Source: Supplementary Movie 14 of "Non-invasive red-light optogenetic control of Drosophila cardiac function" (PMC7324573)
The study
The authors express light-sensitive opsins in the fly heart, shine red light (617 nm LED) on the intact animal and image the heart at the same time with optical coherence microscopy (OCM), a label-free method using near-infrared light.

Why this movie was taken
It belongs to a series in which early pupae received red light for 1, 2, 5, 10 or 20 s; the label "10 s" is this movie's light duration, not a clock. The fly is an early pupa expressing halorhodopsin (NpHR; UAS-NpHR; 24B-GAL4), raised on food with all-trans-retinal. Each fly was recorded for 60 s, with continuous light starting after 5 s. Top: OCM cross-section in grey (brightness is back-reflected light, no fluorescent marker); scale bars 20 µm. Bottom: a plot building up over time, Dimension-Z (µm, black), apparently the heart's size in depth, against time (0 to 60 s). The red line appears to mark the light period and the red star the current time point; neither is explained in the caption.

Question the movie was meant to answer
How does the heart behave before, during and after 10 s of red light, and does its beating rate change over the recording?

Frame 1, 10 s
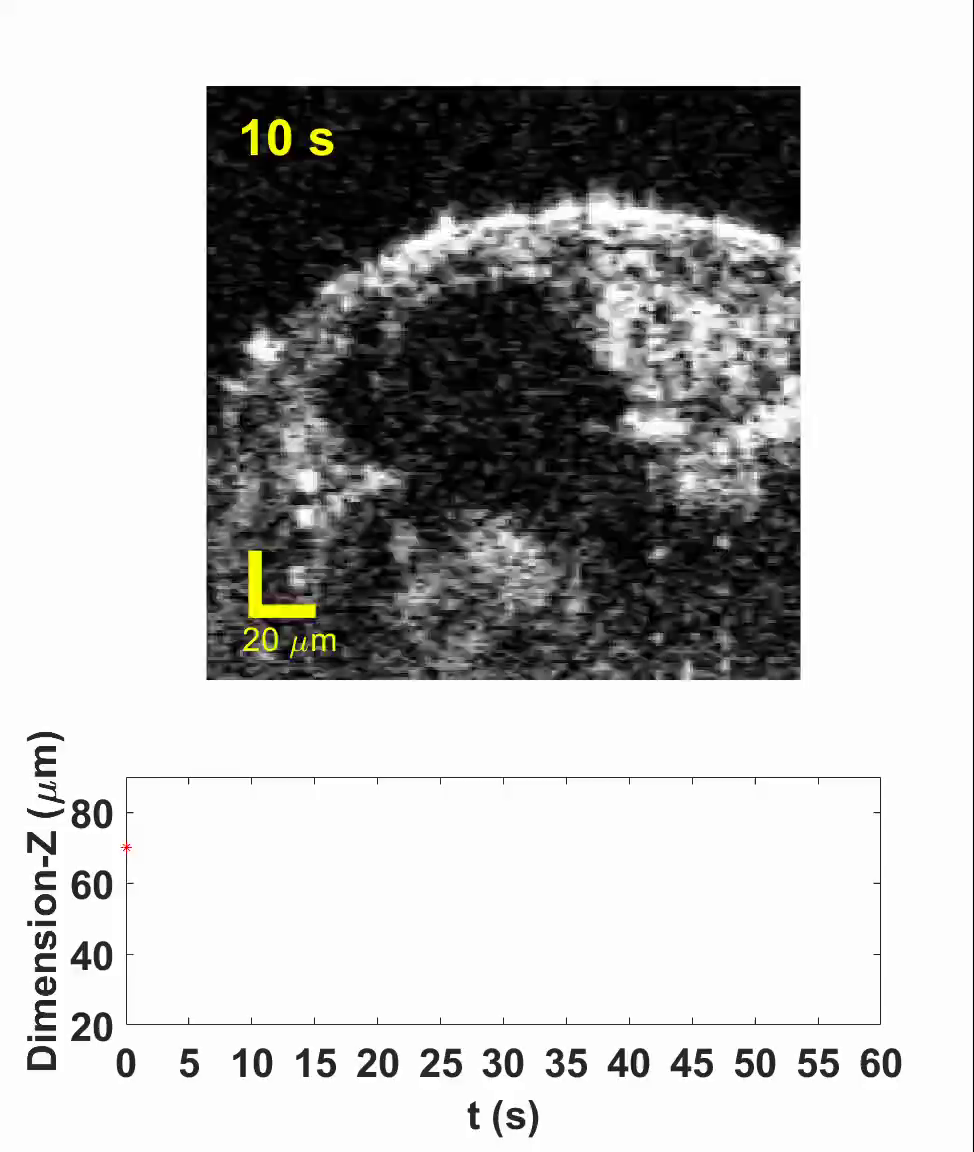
The fly's heart, or dorsal vessel, is a muscular tube just under the dorsal body wall, seen here in cross-section. Its thin wall of cardiomyocytes encloses a lumen filled with hemolymph, which scatters little light and so appears as the dark cavity beneath the bright, curved cuticle and epidermis. The strongly scattering, granular tissue beside it is probably fat body.

The beat is known to be myogenic: pacemaker activity depolarises the cardiomyocytes, calcium enters and triggers further release from internal stores, and the wall contracts to drive hemolymph along the tube. The wall then relaxes and the lumen refills.

24B-GAL4 drives NpHR in mesodermal tissue, including heart muscle, and dietary retinal supplies its chromophore. Under red light NpHR pumps chloride into the cell. This should hyperpolarise the cardiomyocytes, hold them below threshold and stop the heart relaxed. The test is whether 10 s of light does this, and whether and at what rate beating returns.

The recording is at time zero, 5 s before the light, so the pump should be idle. The lumen is wide open, about 70 µm deep on the plot, which suggests a relaxed, filled heart in diastole. A single time point cannot yet show the beat or its rate.

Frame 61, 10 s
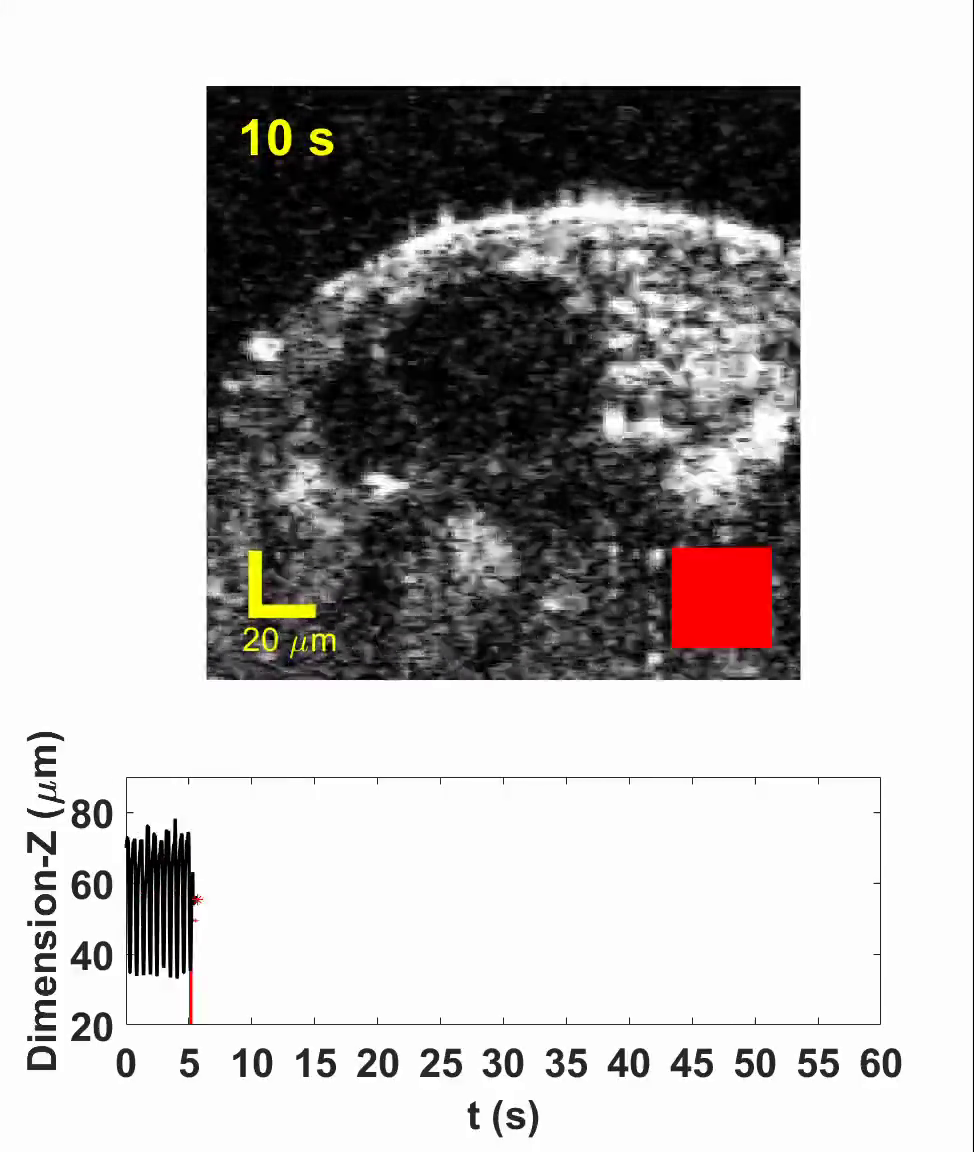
Before the light, the heart beats strongly and regularly: it contracts about every 0.53 s, or 1.9 times per second. Each systole takes the heart from about 72-78 µm in depth to about 34 µm, so the cardiomyocytes more than halve this dimension and then relax fully. When contracted, the wall stands out as a small bright ring inside a dark gap, probably hemolymph outside the heart. Relaxation carries the wall back across most of this gap, leaving a narrow strip along one side even in diastole. This confirms that the opening depth was diastolic and that the unlit pump leaves pacemaking intact.

The light has now been on for roughly half a second, and the rhythm is already disturbed. After the last deep contraction the heart reopens to only about 63 µm and now sits near 55 µm, between systole and diastole in depth. NpHR chloride influx is probably interrupting the cycle, but this is about one beat period at most, so arrest is not yet established, nor is the relaxed state I predicted.

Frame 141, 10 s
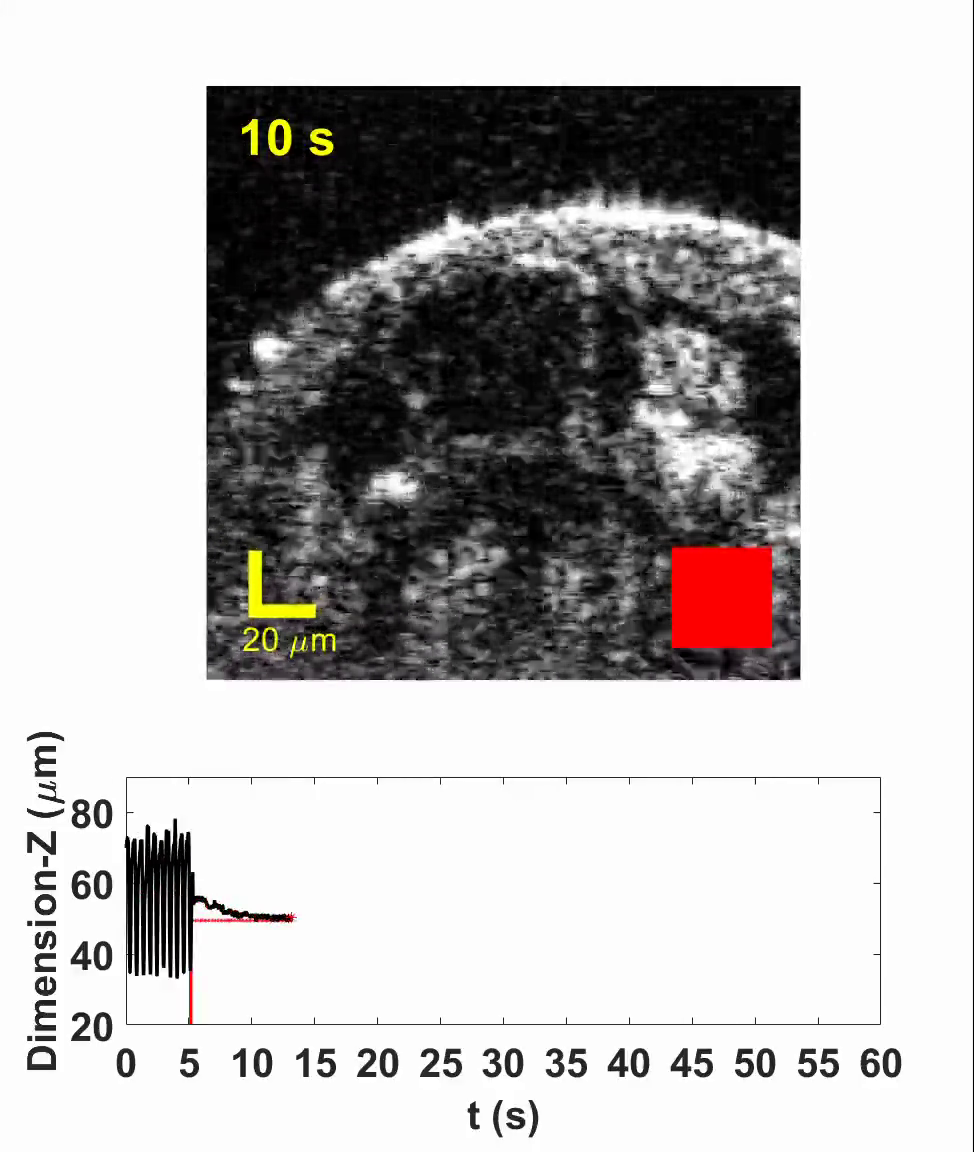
The heart has now arrested: for about 8 s of light the plot shows no contraction, where roughly fifteen would be expected at the earlier rate. NpHR is probably holding the cardiomyocytes too hyperpolarised for pacemaker depolarisation to reach threshold, so no calcium-triggered contraction follows.

The arrested heart looks relaxed but flattened. At mid-height it stays about 60 µm wide, near its diastolic width and almost twice its systolic width, while its depth settles from about 55 to 50 µm, mostly within the first 5 s. The depth is lost at the ventral wall, which lifts away from the tissue below while the dorsal wall stays beneath the cuticle. A held contraction would draw the sides in as well, so residual tone is the weaker explanation. More likely the deepest diastolic opening needs beat-driven filling or an outward pull on the ventral wall. NpHR may also relax supporting muscles that supply that pull, since 24B-GAL4 is active in body-wall muscle too (PMC6789470). In other insects, cutting the alary muscles can collapse the heart (PMC10822924). The slow drift is far slower than a systole and suggests passive settling as hemolymph redistributes.

The presumed fat body meanwhile draws away from the heart, and a dark, probably hemolymph-filled gap exposes the thin wall, which fits fluid moving outside the tube.

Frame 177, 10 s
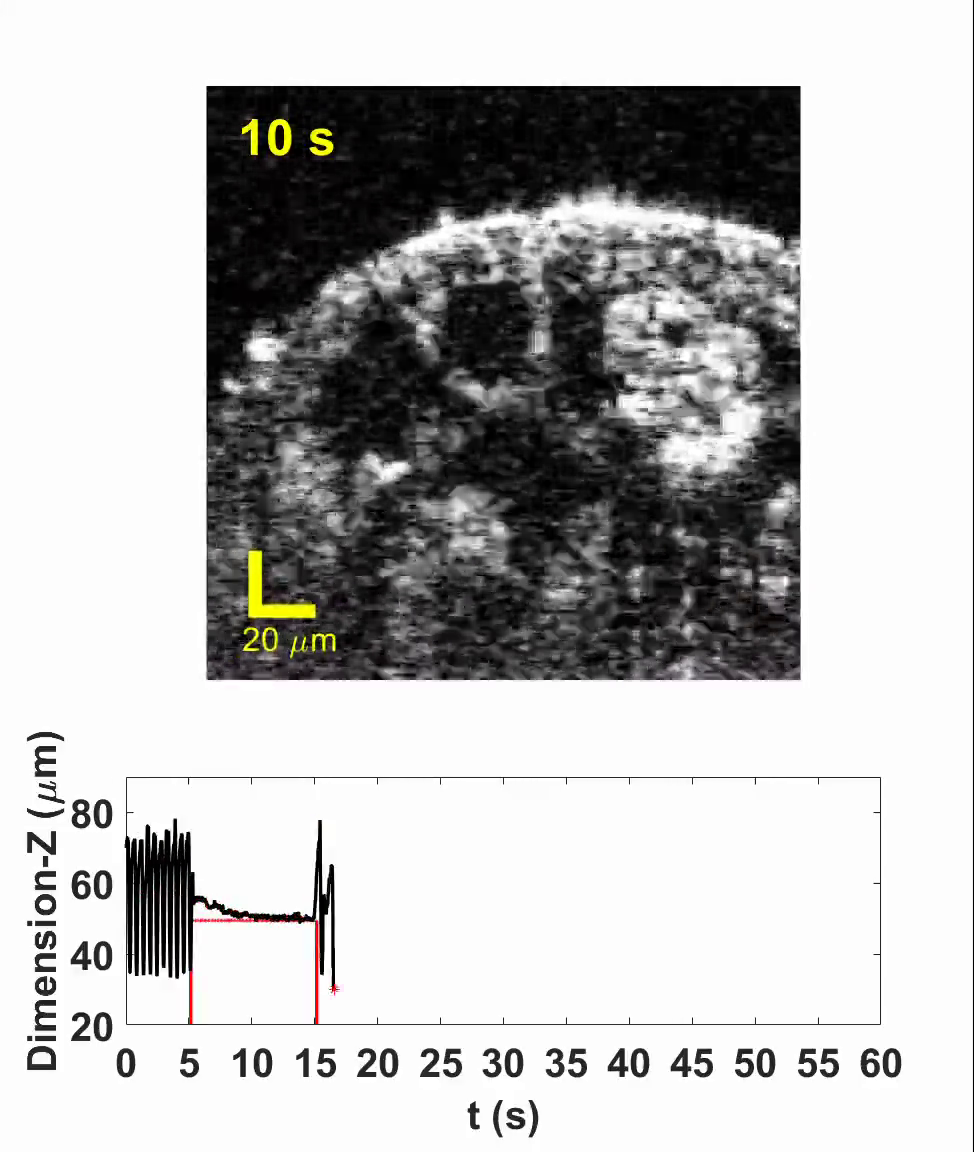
The heart escapes arrest as the light ends, within about 0.2 s, after staying still for nearly the full 10 s. When the chloride pump stops, the membrane probably depolarises back to threshold within a fraction of a second. Channels that recovered during the hyperpolarisation could add a rebound.

The first movement is an opening, not a squeeze: the heart swells from 50 to about 78 µm as its ventral wall drops back and its side spreads toward the fat body, then contracts to about 34 µm. A contraction starting elsewhere along the tube may have pushed hemolymph into this still-relaxed segment; recovering muscles that pull the wall open are an alternative. Either way, the tube could still stretch to its full diastolic size, which supports incomplete filling or loss of outward pull during arrest.

The next cycle is irregular: the heart hesitates in the 50s, reopens only to about 65 µm, then contracts to about 30 µm, shrinking into a small, thick-looking ring. Contraction is therefore at full strength, but these two systoles are about 1.0 s apart, nearly twice the earlier interval. Two beats cannot yet define a recovered rate.

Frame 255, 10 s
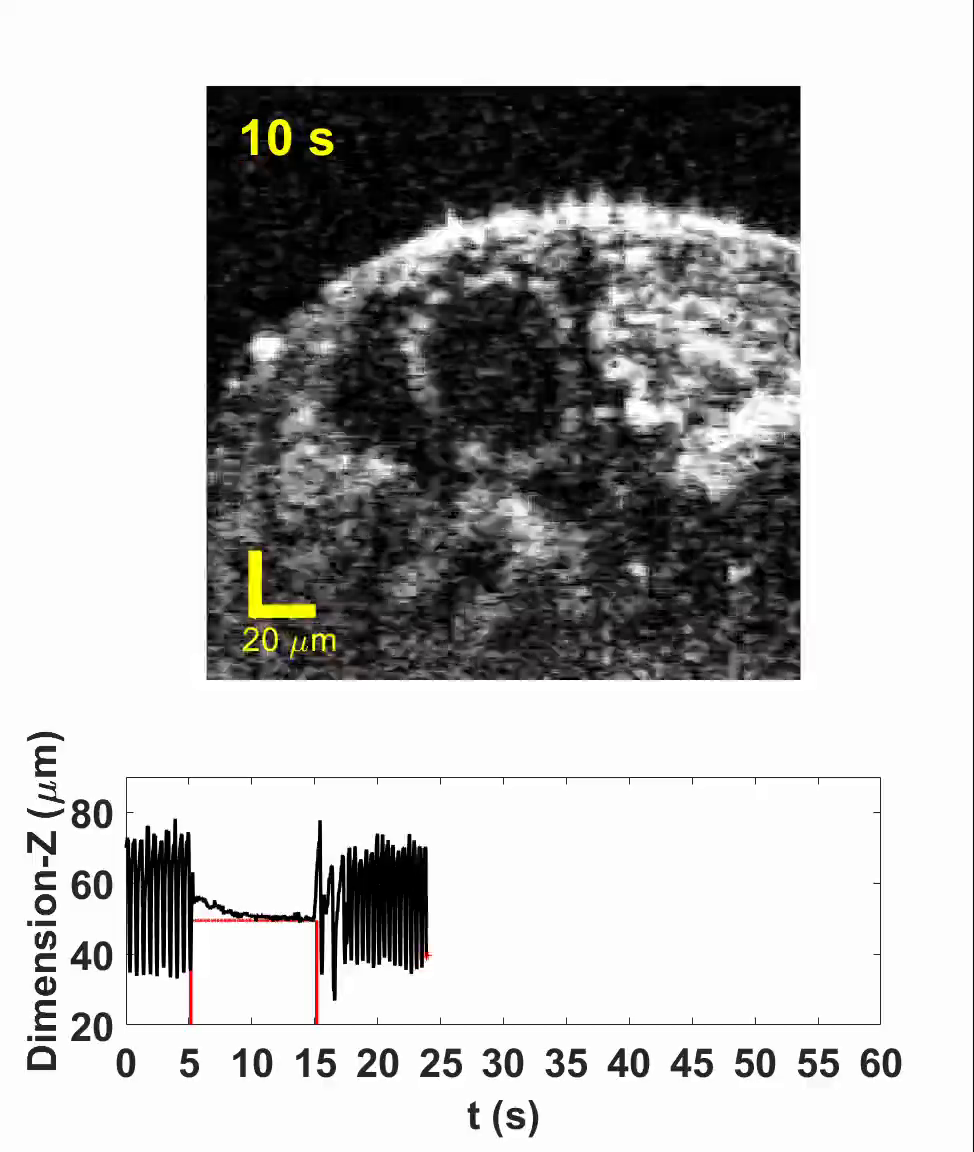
The heart has regained a steady rhythm within about 2.5 s of the light ending, so the pacemaker and contractile machinery survived the arrest. The squeeze that was under way bottoms near 27 µm; after one more long interval, regular beating starts at about 17.4 s.

The recovered heart then overshoots its old rate. It first beats about 2.1 times per second and within about 2 s speeds up to nearly 2.4, roughly a quarter above the 1.9 before the light. Because the rate climbs over several beats, more than an instant rebound is probably involved. One candidate is chloride loading: in neurons, prolonged NpHR pumping raises internal chloride, making later chloride currents more depolarising. In the larval fly heart chloride's equilibrium potential already lies above rest (PMC6789470), so extra internal chloride would push in the same direction. Lasting effects on hyperpolarisation-sensitive channels could also speed pacemaking.

Each stroke is a little smaller, from about 68-74 µm to 36-40 µm, and the current ring is near 40 µm, close to systole. Shorter cycles may leave less time for filling and calcium handling. Troughs deepen slightly toward 35-36 µm, hinting that force is returning. The presumed fat body has spread back along the body wall, probably as fluid and tissue are displaced again by beating.

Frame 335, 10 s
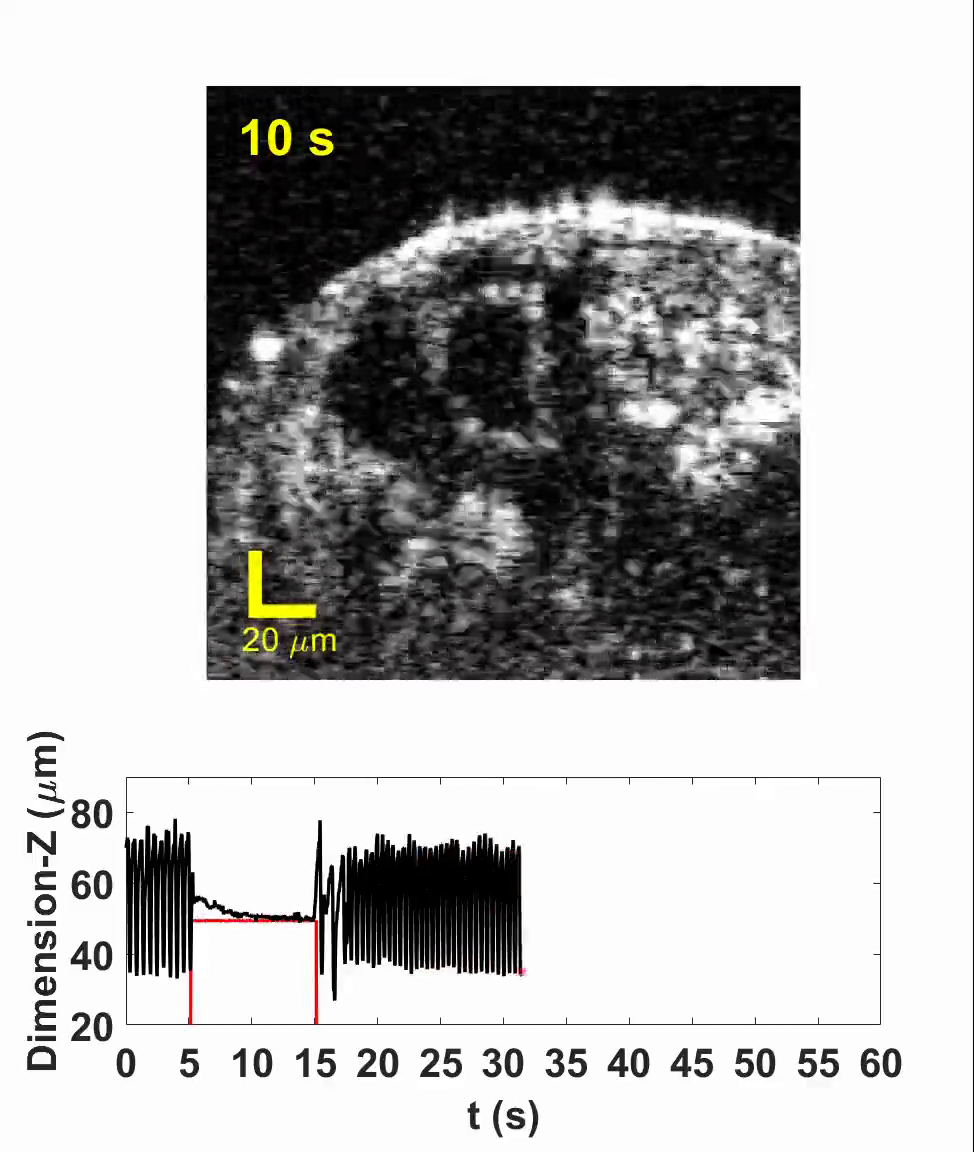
The heart keeps beating without a pause through this interval, and contraction is now back at about its pre-light depth. Systolic troughs creep from about 36 to 34-35 µm, the level before the light, and the current small ring near 35 µm is a full squeeze, with dark, probably hemolymph-filled space around it. Diastolic openings stay near 70-74 µm, so most of the stroke has returned.

The fast rhythm has begun to ease. The rate slips from nearly 2.4 per second at about 24 s to about 2.2-2.3 now, still well above the 1.9 before the light. The squeeze deepens as the cycle lengthens, so longer cycles may be giving calcium handling more time. Yet full depth is back while the rate remains raised, so cycle length is probably not the only factor. Calcium stores refilling beat by beat, or ion gradients settling after the chloride load, would also fit, but the plot cannot separate these.

Faster pacing some 16 s after the light makes a brief rebound current less likely as its sole cause. Slower ionic recovery or a stretch- or stress-related drive could sustain it, and the 5 s baseline is short.

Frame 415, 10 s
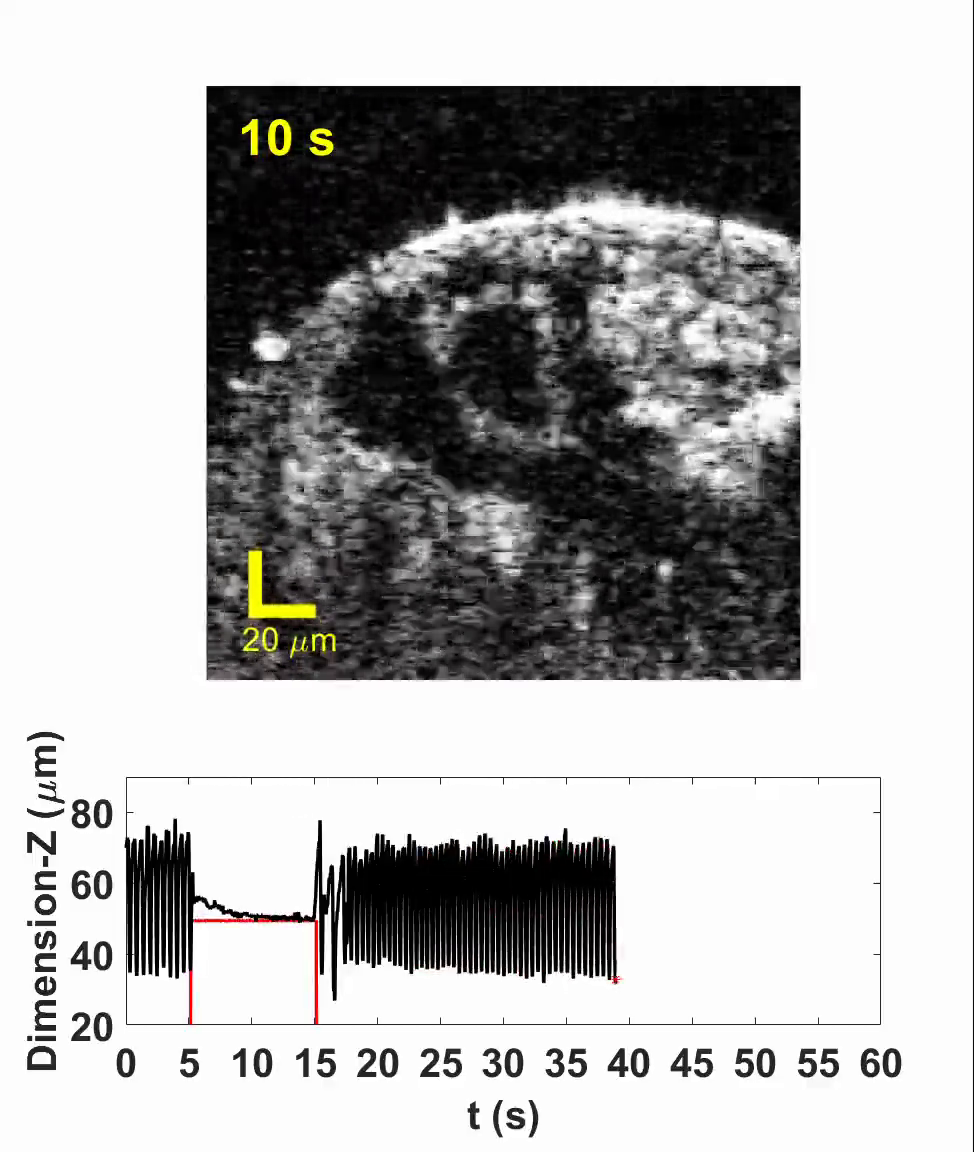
The heart's stroke is now fully restored: some 24 s after the light ended, contractions reach about 33-34 µm, with one near 32 µm, as deep as before the light or marginally deeper. Diastolic openings remain near 70-75 µm, so the extra stroke comes from stronger shortening rather than greater filling. The wall is currently near full systole, pulled into a compact ring with a dark, probably hemolymph-filled space around it that the heart mostly fills again in diastole.

The rhythm stays regular, without pauses or a second arrest, so 10 s of NpHR pumping has left no visible conduction or contractile deficit. The post-light acceleration is fading: the rate has fallen from about 2.2-2.3 to nearly 2.1 per second, more than half of the way back from its peak to the 1.9 before the light. A decline this slow fits chloride and other ion gradients being restored over tens of seconds, with a longer cycle letting calcium stores refill and support the deeper squeeze. That link remains a guess, since neither ions nor calcium are measured here.

